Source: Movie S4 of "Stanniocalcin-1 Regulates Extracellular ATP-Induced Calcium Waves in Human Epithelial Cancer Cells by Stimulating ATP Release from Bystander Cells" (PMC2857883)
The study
The authors scratch confluent monolayers of human epithelial cancer cell lines (A549 lung, PC3 prostate), film intracellular calcium, and test whether STC1, a secreted protein, has any part in the response to mechanical injury.

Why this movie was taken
It is the STC1-treated member of a pair in PC3 cells, made to check whether observations in A549 cells depend on cell type; Movie S3 is the PC3 monolayer without added STC1. Cells are loaded with the dye Fluo-4 (green, brighter when intracellular calcium rises). STC1 is added before the scratch (500 ng/mL for 10 min in the A549 experiments; not restated for PC3). The scratch is a line made by hand with a bent pipette tip during live widefield fluorescence imaging at 37°C. Single panel, 2 frames per second, playback stated as 10 times real speed. Magnification is given as 40× in the caption, but the methods state a 4× objective; no scale bar or clock is mentioned.

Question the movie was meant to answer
What does calcium do across an STC1-treated PC3 monolayer after a scratch, where, and over what time?

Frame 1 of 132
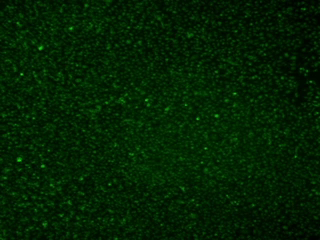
The PC3 prostate cancer cells form a near-confluent sheet at rest, each cell holding its cytosolic calcium low, normally about 100 nM, by pumping it out across the plasma membrane and into the endoplasmic reticulum. Fluo-4 is accordingly dim across thousands of tightly packed cells, a density that fits the 4× objective better than 40×. A few scattered cells are brighter; they may be spontaneously active, rounded, damaged or simply loaded with more dye, and one frame cannot separate these. The monolayer has no scratch line yet, only a small cell-poor patch near one margin, probably a pre-existing gap. The broad unevenness in brightness probably reflects illumination and dye loading.

In other epithelia, torn cells flood with calcium and spill ATP, which diffuses to intact neighbours and acts on P2Y receptors; IP3 then releases calcium from the endoplasmic reticulum. P2X channels and gap junctions can contribute. The scratch will test how far and how long such a signal runs when secreted STC1 has been added beforehand. STC1 has not visibly set off a sheet-wide calcium rise at this moment, though a single frame without an untreated reference cannot exclude a modest shift in baseline or an earlier, finished transient.

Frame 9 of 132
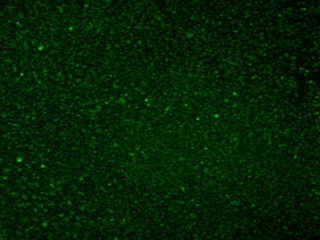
The PC3 sheet stays at rest for these 4 seconds (8 intervals at 2 frames per second): the cells keep their cytosolic calcium steady, with influx and leak balanced by pumping, and Fluo-4 shows no spreading rise and no fixed cell that clearly flashes. The monolayer is still unscratched, and the cell-poor patch at its margin keeps its shape, which supports a pre-existing gap.

A few faint bright specks do move. They glide over the stationary cells in one shared direction, away from the margin with the cell-poor patch, at roughly one to two and a half cell widths per second. They are probably floating debris or loose cells, so the medium is already flowing across the sheet, and anything the cells release would be carried with it.

The scattered bright cells hold their brightness, which makes fast calcium spiking less likely and favours heavier dye loading, rounding or chronic damage. STC1, if already present as described, is not driving a visible calcium wave by itself in this window. This is the pre-injury baseline, and it says nothing yet about how STC1 affects the wound response.

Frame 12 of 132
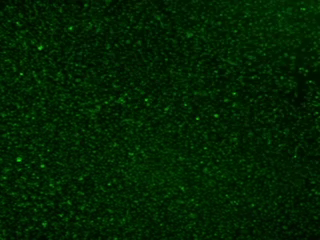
The PC3 cells are probably still at rest and intact, because the brief flood of light in these 1.5 seconds doesn't behave like a calcium response. It covers more than half the field within one 0.5-second frame, changes shape in the next and is almost gone by the third. It also covers the cell-poor patch, where there is little cytosol to report calcium. The likely source is the pipette tip or its shadowless glare entering the light path, as the hand positions it.

A receptor-driven calcium rise would be expected to spread from an injury, brighten individual cells and take many seconds to be pumped away. Here the same cells reappear in the same places at close to their earlier brightness, with a residual haze toward one corner, and no scratch line divides the sheet. A small calcium change beneath the glare can't be excluded. This interval therefore says nothing yet about STC1's effect on the wound response.

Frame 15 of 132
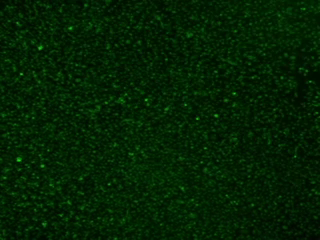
The PC3 cells still hold their calcium at resting level, and the sheet remains unwounded through these 1.5 seconds. The individual cells, including the scattered bright ones, keep their positions and Fluo-4 brightness, and the cell-poor patch keeps its outline. The haze near one corner fades, disappears and then faintly returns, lifting the cell-poor patch along with the cells. That on-off behaviour supports the earlier reading of stray light, probably from the approaching tip, since cytosolic calcium released through receptors would normally take seconds to be pumped away.

No calcium rise has followed the first flood of light, so the sheet shows no sign of having been injured then. A touch just outside the field can't be ruled out: ATP diffusing freely would cover only some tens of micrometres in a second or two, so a distant signal might not have arrived. STC1's effect on the wound response remains untested.

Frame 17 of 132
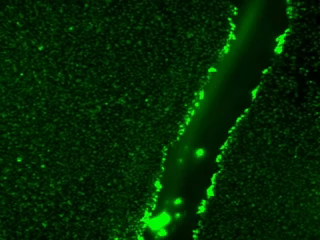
The scratch has now torn through the PC3 sheet, and the cells along both cut edges are the first to show high calcium. Within one second the tip strips a track of cells, leaving a few loose bright cells and a bright clump, probably peeled-off, crumpled monolayer. Fluo-4 is intense in a broken rim mostly one to a few cells deep. Calcium probably pours through ripped membranes down its roughly 10,000-fold gradient, with stretch-activated channels possibly contributing, though rounding and piling up of cells also concentrate the dye. The saturated band half a second earlier was largely the tip itself, which supports the stray-light reading of the earlier flashes.

Beyond the rim, the cells remain near baseline. That is no evidence of a block by STC1: ATP released from torn cells would so far have diffused only tens of micrometres, and P2Y-IP3 signalling adds its own delay. The coming seconds will show whether intact neighbours respond.

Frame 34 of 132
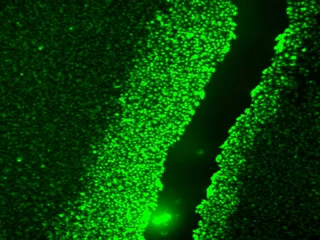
Intact PC3 cells behind both cut edges have now raised their calcium, so the wound signal has reached cells the tip never tore. Within 1.5 seconds Fluo-4 brightens in roughly eight rows on the broader side. Over the next 7 seconds the front slows to about one row per second, reaching about 15 rows there and only about six on the other side.

The slowing fits a messenger spreading and diluting from the wound, probably ATP acting through P2Y receptors and IP3. The first advance, perhaps 120 µm if cells are about 15 µm across, looks too fast for simple diffusion; fluid pushed by the tip may have carried ATP, and direct stretch could contribute. The medium keeps moving afterwards. A floating speck drifts away from the wound over still-unresponsive cells on the broader side at a little over one cell width per second, slightly faster than the slowed front. That flow would carry ATP to the broader side and away from the narrower one, which probably explains much of the lopsided spread.

Most responding cells stay bright, so release or entry still outweighs pumping, while distant cells remain at baseline. STC1 has not abolished the response; whether it changes its reach requires the untreated monolayer.

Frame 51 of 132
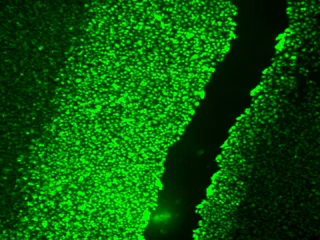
The calcium wave is still recruiting intact PC3 cells on the broader side of the wound, while the narrower side has stalled and begun to recover. Over these 8.5 seconds the broader band nearly doubles in depth, from about 15 to 27 rows, and the advance quickens from about one row per second to nearly two. If cells are about 15 µm across, that is roughly 15 rising to 27 µm/s. Simple diffusion from the wound, which should keep decelerating, cannot explain a front that speeds up.

Cells passing the signal on by releasing their own ATP could sustain it, but such a relay should run both ways. The lopsidedness favours the medium seen drifting toward the broader side, carrying ATP there and away from the narrower edge, perhaps alongside relay. On the narrower side the front halts at about six rows, and the outer responding rows lose about a fifth of their Fluo-4 rise, probably as pumps clear calcium and ATP falls locally. On the broader side the first three or so rows at the cut edge also dim slightly, but the cells behind them hold their level, suggesting continued stimulation. STC1 has not prevented long-range spread.

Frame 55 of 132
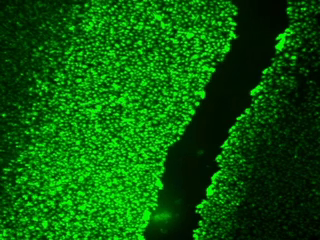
The calcium wave keeps recruiting intact PC3 cells on the broader side, adding about four or five rows in 2 seconds. At the assumed 15 µm per cell that is still around 30 µm/s, so the signal shows no clear slowing as it nears the field margin. This again argues against simple diffusion from the wound, but does not separate ATP-triggered ATP release from ATP carried by moving medium.

The front is ragged: small groups of cells raise Fluo-4 several cell widths ahead of it, and the dim cells behind them fill in over the next second or so. Such skipping suits an extracellular messenger acting on cells of unequal sensitivity, perhaps through differing P2Y receptor levels, better than strict passage through gap junctions. Newly recruited cells are dimmer than those behind, probably because their calcium is still rising or their ATP dose is lower.

Cells already recruited remain high, while the narrower side shows no renewed advance. STC1-treated cells can therefore sustain long-range spread.

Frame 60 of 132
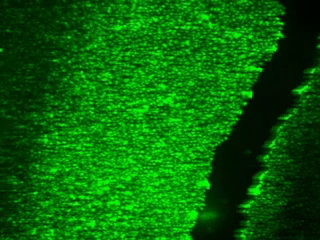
The calcium wave is still recruiting intact PC3 cells on the broader side, now roughly 37 rows behind the cut edge and about 21 seconds after the scratch. The whole dish is being moved, since both edges and the loose debris shift together and the gap keeps its width; this is neither migration nor wound closure. Measured from the cut edge, the front gains about five rows in 2.5 seconds, around 30 µm/s at the assumed 15 µm per cell, so it shows no sign of slowing.

Cells behind the front keep high Fluo-4 signal back to the wound and do not dim further in this interval; only the few rows at the cut edge sit slightly below their earlier peak. Continued ATP exposure, or calcium entry after store release, could sustain this. On the narrower side, a bright rim persists beside dimmer cells, with no renewed outward spread. Moving the dish may also stir ATP in the medium, so later spread cannot be credited to cell relay alone. STC1-treated cells still support the wave.

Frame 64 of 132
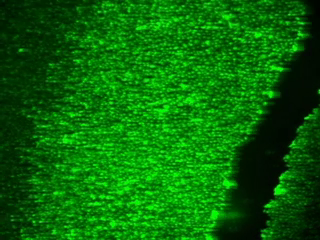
The calcium wave is still recruiting intact PC3 cells on the broader side, and about 23 seconds after the scratch it has not run out. The moving dish brings dim, unrecruited cells into view at the far margin, so the front seems almost parked in the field. Measured from the cut edge, it has gained roughly three or four rows in 2 seconds, so at the assumed 15 µm per cell it keeps about its earlier pace.

That pace was set before the dish began to move, so stirring is probably not the main driver. Medium lagging behind the dish would still slide toward the broader side and could add to the drift already carrying ATP that way.

Recruited cells keep high Fluo-4 signal back to the wound, with no clear recovery. The narrower side shows its bright rim and dimmer cells behind it, but its more distant cells are leaving view, so late spread there can no longer be judged. Propagation clearly persists with STC1; whether STC1 alters it needs the untreated pair.

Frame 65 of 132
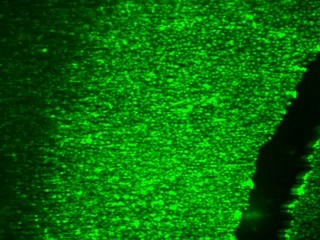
The PC3 calcium wave gains too little ground in this half second to measure. Relative to fixed landmarks such as the clump on the cut edge and the lone bright cell ahead of the front, the leading responders on the broader side hold nearly the same place. At the earlier pace, only about one new row would be expected, which motion blur could hide, so this is not evidence that the wave has stopped.

The dish has moved again, carrying both wound edges and the debris together, and brings more distant cells into view. Most are dim and so probably not yet recruited. The few brighter ones could be early responders or the heavily loaded cells seen at rest, because their earlier state was out of view.

Recruited cells keep high Fluo-4 signal back to the wound, so calcium release or entry still matches removal about 24 seconds after injury. What remains visible of the narrower side keeps its bright rim and dimmer interior. Nothing here changes the reading of STC1.

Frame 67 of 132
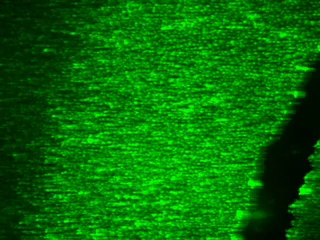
The PC3 calcium wave recruits at most a few more cells in this second. Small groups ahead of the front on the broader side, mainly near the end of the wound with the clumps, have stronger Fluo-4 signal. One or two rows would match the earlier pace, but the dish moves again at the end and smears the cells, so neither slowing nor continued speed can be shown.

Before the smear, individual cells are clearly resolved and stay bright from the front back to the cut edge, about 25 seconds after injury. Calcium release or entry therefore still keeps up with pumping there; the softer, slightly dimmer look afterward is blur, not recovery. Across the wound, the rim stays bright beside dimmer cells. Those rim cells still hold dye, so they are probably not all burst; damaged but resealed membranes, or rounding, could explain their brightness. The reading of STC1 is unchanged.

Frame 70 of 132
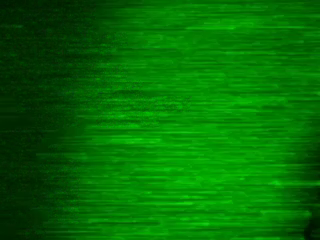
The PC3 sheet is still in its high-calcium phase about 26 seconds after the scratch, with the wave front still lying among intact cells far from the wound. While the dish is briefly still, the recruited cells keep strong Fluo-4 signal from the front back to the cut edge. This supports the earlier view that their softer look was motion blur, and means calcium release or entry still keeps up with pumping. At the front, a few cells may brighten just ahead of their neighbours. That is at most about a row in half a second, which the earlier pace would allow but which is too little to give a speed.

The dish then moves sharply, smearing the cells and bringing more dim, probably unrecruited sheet into view, so the wider dim zone is not recovery. The narrower side of the wound has almost left the field, so its recovery can't be followed now. None of this changes the reading of STC1.

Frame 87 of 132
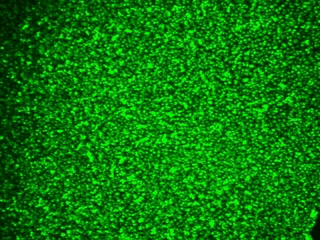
The calcium wave recruits almost all the remaining intact PC3 cells in view, roughly 35 seconds after the scratch. With the dish nearly still, cells that were dim raise Fluo-4 in place, confirming that they were unrecruited rather than recovered. The front gains about 16 rows in 7.5 seconds, around 33 µm/s at the assumed 15 µm per cell, with no clear slowing some 65 rows (perhaps 1 mm) from the wound.

Steady speed over that distance cannot come from simple diffusion of ATP from torn cells, and ongoing dish motion isn't needed. Flow, however, is visible: floating specks glide over the stationary cells from the wound toward the front at nearly three cell widths per second, against about two for the front. Medium next to the cells moves more slowly than medium above them, so drift alone could carry ATP at the wave's pace. A relay in which ATP triggers further ATP release may help but is not required. Scattered early responders again precede their neighbours, suiting an extracellular messenger.

Cells recruited first, nearest the wound, have begun a slow recovery, losing roughly a tenth of their signal while cells nearer the front hold theirs. STC1-treated cells clearly sustain a wave over about a millimetre, but STC1's own effect needs the untreated pair.

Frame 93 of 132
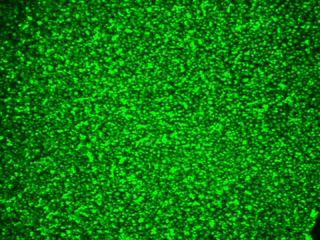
The calcium wave recruits the last dim strip of intact PC3 cells in view, about 38 seconds after the scratch, and its front is now running out of the field. The dish is nearly still, so these cells brighten in place. The strip fills over 3 seconds by roughly six rows, which at the assumed 15 µm per cell keeps the earlier pace of about 30 µm/s. Individual cells again respond before their neighbours, and the gaps between them fill in over the next second or two.

Even the farthest cells in view respond, so the signal has not visibly died out with distance. Floating specks are still drifting toward the front faster than it moves, so ATP carried by the medium, a relay renewed by ATP release, or both could keep it going. The farthest cells' lower brightness probably combines weaker illumination at the margin with calcium still rising. Cells recruited earlier stay well above rest, but those nearest the wound continue their slow dimming, so pumping is starting to gain on release and entry there. The field now gives only a minimum reach for the wave in STC1-treated cells.

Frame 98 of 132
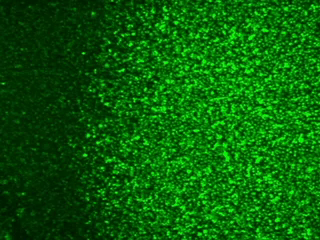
The calcium wave is still running through the PC3 sheet about 40 seconds after the scratch, now beyond what was visible before. The dish has been moved again, bringing new cells into view. Their low Fluo-4 signal means they are unrecruited, not recovered, and the step to bright cells is the live front. Measured against landmark cells, the front now lies just past the last cells visible earlier, having gained perhaps two to four rows in 2.5 seconds. Motion blur and changed illumination prevent a firm speed, so mild slowing can't be excluded.

The front has also become shallower: the passage from dim to fully bright cells now spans about nine rows, against about five when the wave was half as far from the wound. That spread suits a messenger that mixes and dilutes as it travels, with cells of unequal sensitivity responding at different doses. A relay could still contribute, and the moving dish may stir the medium. A few bright cells ahead of the front may be early responders or heavily loaded cells. Recruited cells still in view stay bright, without clear recovery; the wound edge has left the field. STC1-treated cells therefore carry the wave beyond the earlier minimum reach.

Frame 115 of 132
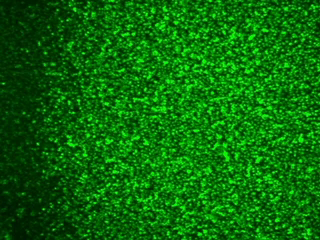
The calcium wave is still recruiting intact PC3 cells about 49 seconds after the scratch, but at about half its former pace. With the dish now still, dim cells raise Fluo-4 in place, confirming that they were unrecruited. The front gains roughly 10 rows in 8.5 seconds, about 18 µm/s at the assumed 15 µm per cell, against about 33 µm/s before the dish was last moved. Different brightness cut-offs give similar slowing, so weaker illumination at the margin is unlikely to be the whole cause.

The medium has slowed too: two floating specks now drift toward the front at about two cell widths per second, compared with nearly three earlier. Wave and drift slowing together favours ATP carried by flow as a main driver, although a relay in which each cell passes on less ATP, or faster breakdown by ecto-nucleotidases, could also slow the front. Scattered cells again respond several widths ahead, with neighbours filling in over seconds, as expected for an extracellular messenger.

Cells behind the front stay well above rest. Those recruited earliest lose a few percent of their signal, a slow start to recovery, while later ones hold. STC1-treated cells still carry the wave, but whether STC1 alters its speed or duration needs the untreated pair.

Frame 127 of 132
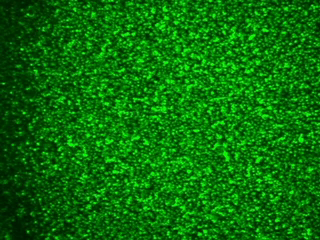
The calcium wave keeps moving through intact PC3 cells about 55 seconds after the scratch, and it has nearly filled the field again. The dish is still, so these dim cells brighten in place: the front gains roughly six rows in 6 seconds, or about 15 µm/s at the assumed 15 µm per cell. That is close to the previous interval and about half the wave's best sustained pace, so it has slowed but not stopped.

The same two floating specks continue toward the front at about two cell widths per second, still ahead of its pace. ATP carried in the slower layer of medium close to the cells could therefore account for the advance; relay by the cells' own ATP release may add to it but can't be told apart here.

Single cells again light up ahead of the front and their neighbours fill in behind. Cells far behind the front have kept high Fluo-4 signal for at least 15 seconds, so they show a prolonged elevation rather than a brief spike, but the earliest recruited of them are slowly dimming. Continued ATP exposure or store-operated calcium entry could hold calcium up while pumps begin to gain on it. STC1-treated cells have not visibly stopped the wave.

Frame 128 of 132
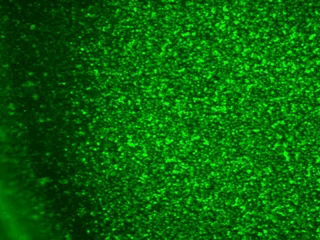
The calcium wave gains too little ground in this half second to measure, but its front is easier to judge. The dish has jumped, and landmark cells show that the boundary between bright and dim cells moved with the sheet. It now lies well inside the field, so it is not just weak illumination at the margin. Beyond it lies a newly seen dim strip, which probably contains unrecruited cells with a few scattered early responders or heavily loaded ones, though sparser or defocused cells could look similar.

Past that strip is a diffuse glow with a curved border and few resolvable cells. It is probably the well wall or stray light rather than a second calcium response. If it is the wall, the front is approaching the edge of the monolayer, where the wave would run out of cells rather than of signal.

Recruited cells keep high Fluo-4 signal about 56 seconds after the scratch, without clear recovery. The reading of STC1 is unchanged.

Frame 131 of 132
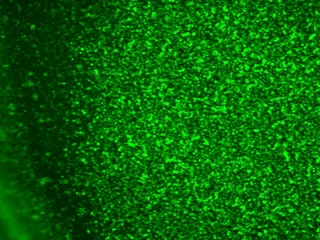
The calcium wave is at most creeping forward through intact PC3 cells about 57 seconds after the scratch. With the dish still, a few cells at the ragged front strengthen their Fluo-4 signal in place, and some gaps between early responders fill in. The gain is less than one row in 1.5 seconds, where the recent pace of about 15 µm/s would predict one or two. The wave may be fading as it nears what is probably the edge of the sheet, but the interval is short and image sharpening after the dish jump could account for some of the change, so no new speed can be claimed.

The strip beyond stays mostly dim, and its scattered bright cells hold steady, which favours heavy dye loading for at least some of them. The diffuse glow past it neither spreads nor resolves into cells, supporting the well wall or stray light.

Recruited cells remain bright in this short stretch. With the recording nearly over, neither the wave's final reach nor the full duration of its calcium elevation is captured, and STC1's effect still needs the untreated pair.

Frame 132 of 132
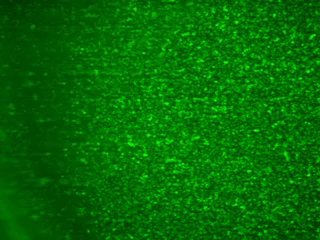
The PC3 cells show no measurable calcium change in this last half second. The veil of extra signal lies over dim cells and the spaces between them alike, while bright cells lose contrast in place. That points to stray light or a frame blended with a motion-smeared one, since a calcium rise would brighten individual cells. The wave front has not visibly moved, and the recruited cells are still bright about 57 seconds after the scratch.

Across the movie, torn edges rose first, then intact cells responded some 95 cell widths away on the broader side, about 1.4 mm if cells are about 15 µm across. The front burst out, slowed, regained about 33 µm/s and then fell to about 15 µm/s. Simple diffusion from the wound can't sustain that. Floating specks drifted toward the broader side before and after the scratch, always somewhat faster than the front, so flow carrying ATP probably drove much of the spread and left the narrower side starved of it. ATP-triggered ATP release may have helped, though this movie tests neither ATP nor its receptors. Calcium stayed high in most recruited cells while in view, with slow dimming in the earliest. STC1 did not abolish the wave; whether it strengthened, weakened or prolonged it needs the untreated pair.

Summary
PC3 cells hold cytosolic calcium low, and Fluo-4 stayed dim and steady for about 8 s before injury. The scratch (frames 16–17, about 8 s) tore away a track of cells, and those on both cut edges were the first to show high calcium. Within seconds, intact cells behind both edges responded. On the narrower side the response stalled about six rows deep by some 12 s after injury and then dimmed. On the broader side it kept recruiting cells until nearly the end of recording, about 57 s after injury and some 95 cell widths away (1.4 mm if cells are about 15 µm across). On that scale the front burst out at about 65 µm/s, slowed to about 14, regained about 33 and ended near 15 µm/s. Recruited cells mostly stayed bright, but the earliest ones were slowly dimming from about 20–30 s after injury.

In other epithelia, torn cells spill ATP, which acts on P2Y receptors and releases stored calcium through IP3; in scratched breast cancer cells, apyrase or a P2Y2 antagonist blocks spread to neighbours [PMC5982755]. Here floating specks show the medium drifting toward the broader side before and after the scratch, so flow probably carried the messenger. A relay of ATP release may have helped. The movie tests no molecule, and the dish was moved repeatedly from about 20 s after injury.

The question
In the STC1-treated PC3 sheet, calcium rises first at both cut edges (frame 17), then in intact cells on both sides (frame 34). It spreads far on one side only (frames 51–98) and is still advancing at 55 s (frames 115–127). Most cells there show a prolonged rise rather than a brief spike.

The movie answers the question partly. Onset, direction and minimum reach are clear. Final reach and full recovery are not captured, the wound edge leaves view, and speed depends on an assumed cell size. In Movie S3, the untreated pair, the wave is also lopsided: one side reaches about 12 cell widths and then recedes, and the other carries a weaker rise to the field margin, at least 26 widths away. The treated wave therefore looks stronger and longer-reaching, which would fit enhancement by STC1. But this is one monolayer each, the untreated field was not moved to follow its wave, and the one faint speck trackable there drifted several times more slowly. Flow, dye loading and the force of the scratch could produce the same difference.

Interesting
1. The response is lopsided: the narrower side stalls and dims while the broader side keeps recruiting cells (frames 34–51). Specks drift from the narrower toward the broader side (frames 1–9, 18–29, 76–93, 99–127), so flow carrying ATP downstream is the likeliest cause. The asymmetry and drift are clear, the causal link only probable. Reversing a controlled flow, or scratching without flow, would test it.

2. The front runs at roughly 0.6–0.8 of the specks' speed in three intervals, and both slow late in the movie. Its border also widens, from about five rows at frame 51 to about nine by frame 115. I am fairly confident that diffusion from the wound alone is insufficient; whether cells renew the signal is open, and in astrocytes distant spread was attributed to ATP released near the stimulus rather than renewed on the way [PMC5640625]. Only a few specks were tracked, and they float above the cells. Apyrase, P2Y antagonists and blockers of ATP release, with luciferase imaging of ATP in still medium, would separate flow from relay.

3. Scattered cells respond several cell widths ahead, then neighbours fill in (frames 55 and 115). They may have more P2Y receptors or lower thresholds; some bright cells may simply hold more dye. Confidence is moderate. Ratiometric imaging with uniform ATP doses, followed by receptor staining of the same cells, would distinguish these.

